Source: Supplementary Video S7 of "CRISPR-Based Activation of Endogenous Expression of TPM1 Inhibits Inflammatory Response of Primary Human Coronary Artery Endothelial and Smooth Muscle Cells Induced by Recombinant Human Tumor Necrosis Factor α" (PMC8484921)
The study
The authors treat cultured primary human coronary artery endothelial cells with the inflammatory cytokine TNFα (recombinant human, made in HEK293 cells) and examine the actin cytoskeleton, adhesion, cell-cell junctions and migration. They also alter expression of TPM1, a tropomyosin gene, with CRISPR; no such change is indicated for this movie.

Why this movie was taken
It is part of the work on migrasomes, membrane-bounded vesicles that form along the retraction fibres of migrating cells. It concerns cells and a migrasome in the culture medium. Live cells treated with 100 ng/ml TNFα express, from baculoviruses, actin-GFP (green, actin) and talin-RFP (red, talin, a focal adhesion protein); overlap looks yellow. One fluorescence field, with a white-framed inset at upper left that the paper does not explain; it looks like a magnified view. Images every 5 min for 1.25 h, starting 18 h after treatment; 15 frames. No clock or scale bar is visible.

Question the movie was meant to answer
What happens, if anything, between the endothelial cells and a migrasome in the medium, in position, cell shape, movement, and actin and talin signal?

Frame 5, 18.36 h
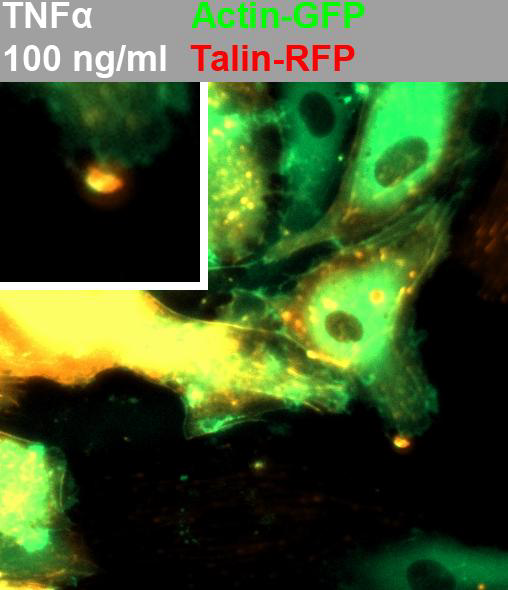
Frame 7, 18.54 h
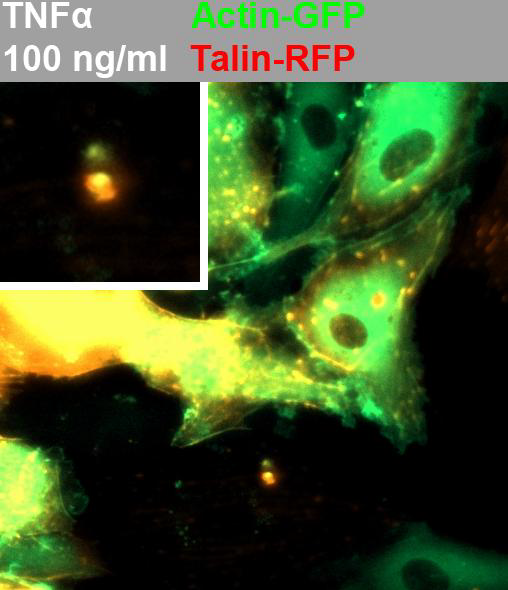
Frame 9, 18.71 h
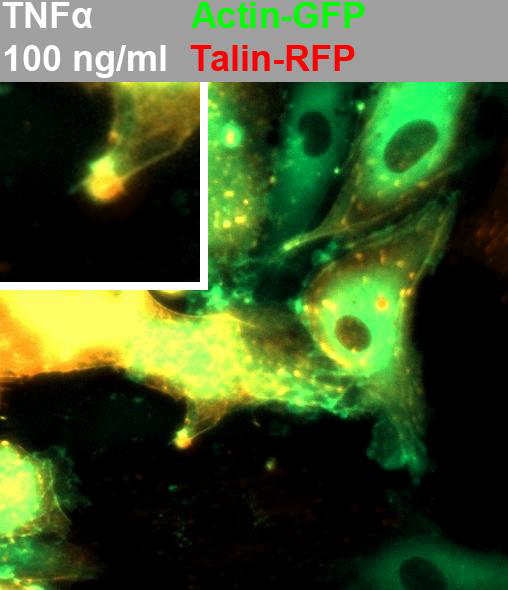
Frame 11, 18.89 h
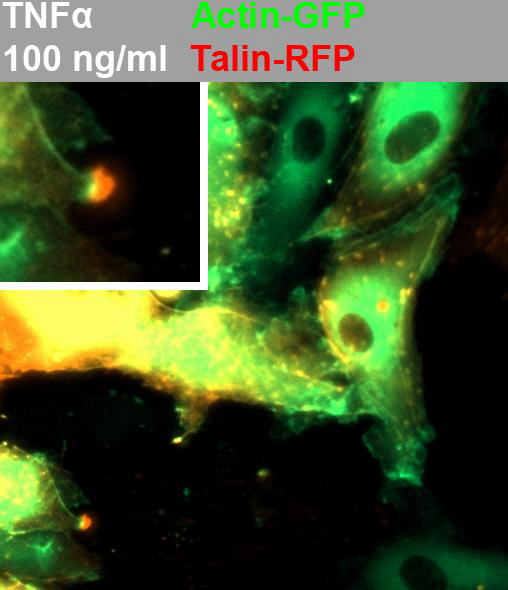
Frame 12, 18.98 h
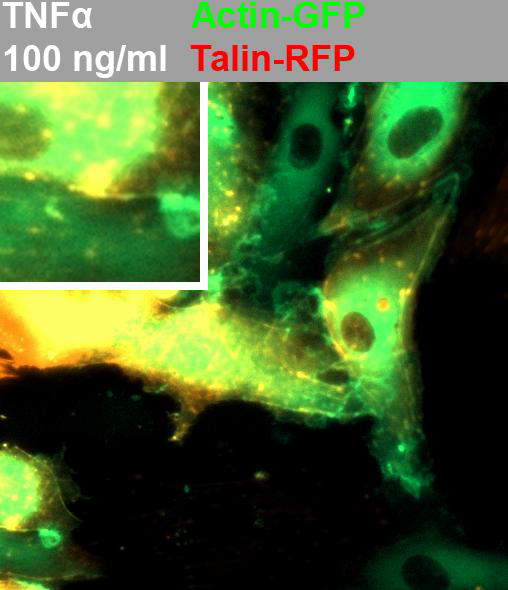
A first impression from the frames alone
The actin-rich face of the migrasome candidate tends to point the way it moves next. Seen: the candidate carries actin mainly on one side and talin on the other. At 18.36 and 18.45 h the actin side faces the direction of the next displacement. At 18.54 h it faces up toward the strongly labelled neighbour, and the body then moves toward that cell. At 18.80 h it faces obliquely toward the lower-left cell, and the next step goes that way. At 18.89 h it faces that cell, and the body next appears over or under it. At 18.62 h the actin side does not lead, and 18.71 h cannot be read because cell actin overlaps. Inference: a passively tumbling particle should show no such relation. It could be a motile actin-driven fragment (cytoplast), a body pulled by a thin process attached at its actin side, or motion between the two channel exposures. The number of cases is small and I judged them by eye.

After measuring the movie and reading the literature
Floating body's actin side does not reliably lead
A single small body crossing cultured vessel-lining cells is often brighter in actin on one side, but that side pointed clearly toward its next move in only 5 of 9 measurable steps, which is no better than chance.

What would settle this cannot be done with the file: there is one body, no record of flow, no exposure timing and no actin inhibition. Why the body moves, and why it looks two-sided, is therefore untested.

What is seen is a small bright body crossing a gap between TNF-treated coronary endothelial cells. The inset is a 2.25-fold window centred on it. Actin and talin are unevenly distributed in it, most plainly in frames 6, 10 and 11, and a stationary speck shows mostly small channel offsets. The reader proposed that the actin side leads, as the front of a crawling cell does.

Counting every step that can be measured, the actin side points clearly forward in 5 of 9 and backward or sideways-back in 4 of 9. The five are the ones the reader listed. Frame 8 points almost exactly the wrong way, and frames 3 and 4 had not been counted; frame 4 is weak and changes sign with the threshold. The mean cosine is 0.08 to 0.22, no different from random directions (p 0.18 to 0.37) or shuffled ones (p 0.06 to 0.25). Agreement with the step already taken is about as weak.

Some measurements lean the reader's way. Dropping frame 9, where cell actin overlaps, gives shuffle p values of 0.017 to 0.05, and the seven strongest offsets average 0.37. Against these, dropping all three cell-contact frames brings the mean to about zero, and these subsets were chosen after the fact.

The body's course is nearly straight (straightness 0.92), while its actin side turns widely (resultant 0.10 against 0.91 for the steps). Steering with 40 degrees of scatter would almost always have been detected; a bias as loose as 80 degrees would be missed half the time. I infer an unevenly labelled body carried along and turning, but uneven step lengths and the lack of a flow measurement leave self-propulsion open. Exposure lag was tested indirectly: the offset does not grow with step length and does not follow the path, though it is not excluded.

Neither other movie opened offers a comparable body. The source paper treats floating migrasomes as signals to cells and draws a uniform disc; none of the passages or figures opened analyses internal polarity. The nearest known result is platelet migration, where the actin-rich edge does predict direction. What remains is an uneven distribution in one body, without a supported link to its motion.

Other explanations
1. Motile actin-driven fragment (cytoplast, blebbisome-like vesicle, stray cell): about 0.15. For: straight, stop-and-go path, changing outline; 5 of 9 steps align. Against: 4 of 9 do not; tight steering excluded. Self-propulsion without an actin front is not excluded.

2. Movement between green and red exposures: about 0.15 as the main cause of the offset. For: shifting red onto green raises their correlation (f6 0.81->0.90, f10 0.81->0.90, f11 0.62->0.88). Against: the offset does not scale with step length (next -0.12, p 0.77; previous +0.31, p 0.46) and does not follow the mean of the two neighbouring steps (cosines -0.70, 0.93, 0.85, 0.23, -0.98, 0.02, 0.44, 0.99); at mean speed a 1-2.7 px offset needs about 5-13 s (inference). Exposure order is not stated in the passages read.

3. Neighbouring cell actin brightens the near side: about 0.1. For: frames 5, 9 and 11 touch or overlap cells, and the mean falls to about zero without them. Against: the actin side does not generally face the nearest cell (mean cosine 0.14-0.26 over 8 frames), and frames 6 and 10 are clear of cells yet two-sided.

4. Pulled by a thin process on the actin side: about 0.05. No tether is visible in the free frames, but a very thin one would be missed.

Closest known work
Nearest opened: PMC7666582 (passages). In platelets, anucleate bodies, the dominant lamellipodium sets the leading edge and strongly predicts migration direction. Same: actin side predicting travel of an anucleate body. Differs: shown there with inhibitors; here 5 of 9 steps of one body of unknown identity.
PMC11906356 (opened, passages): blebbisomes, about 10 um vesicles that move independently; its migrasome movie is noted for lack of blebbing or motility. No actin/talin direction test in the passages read.
PMC12540046 (opened, passages): commentary on blebbisomes.
PMC11473597 (opened, passages): review; migrasomes 0.5-3 um, staying put or carried by flow.
PMC5206284 (not opened; title and opening): model of moving lamellipodial fragments.
Left as new: only an uneven actin/talin distribution in one fast-moving body; no supported link to its motion.

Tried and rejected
Fixed channel misregistration: the body's offset changes direction between frames while the static speck's is mostly small. Frame 12 hidden in the main view: the inset places the body at the extreme left edge, on the lower-left cell boundary. First partial-overlap search gave no output, replaced by masked correlation. Untreated background beside cells replaced by local fill-in; its more favourable p values are reported. Leftward bias of actin sides as the explanation of alignment: left-axis cosine over all frames only -0.08 to +0.10 in all nine frames where printed. Actin side facing the nearest cell: mean cosine 0.14-0.26, not supported. Exposure lag scaling with step length: not supported, n = 9. S5 and S6 bodies as replicates: not usable.

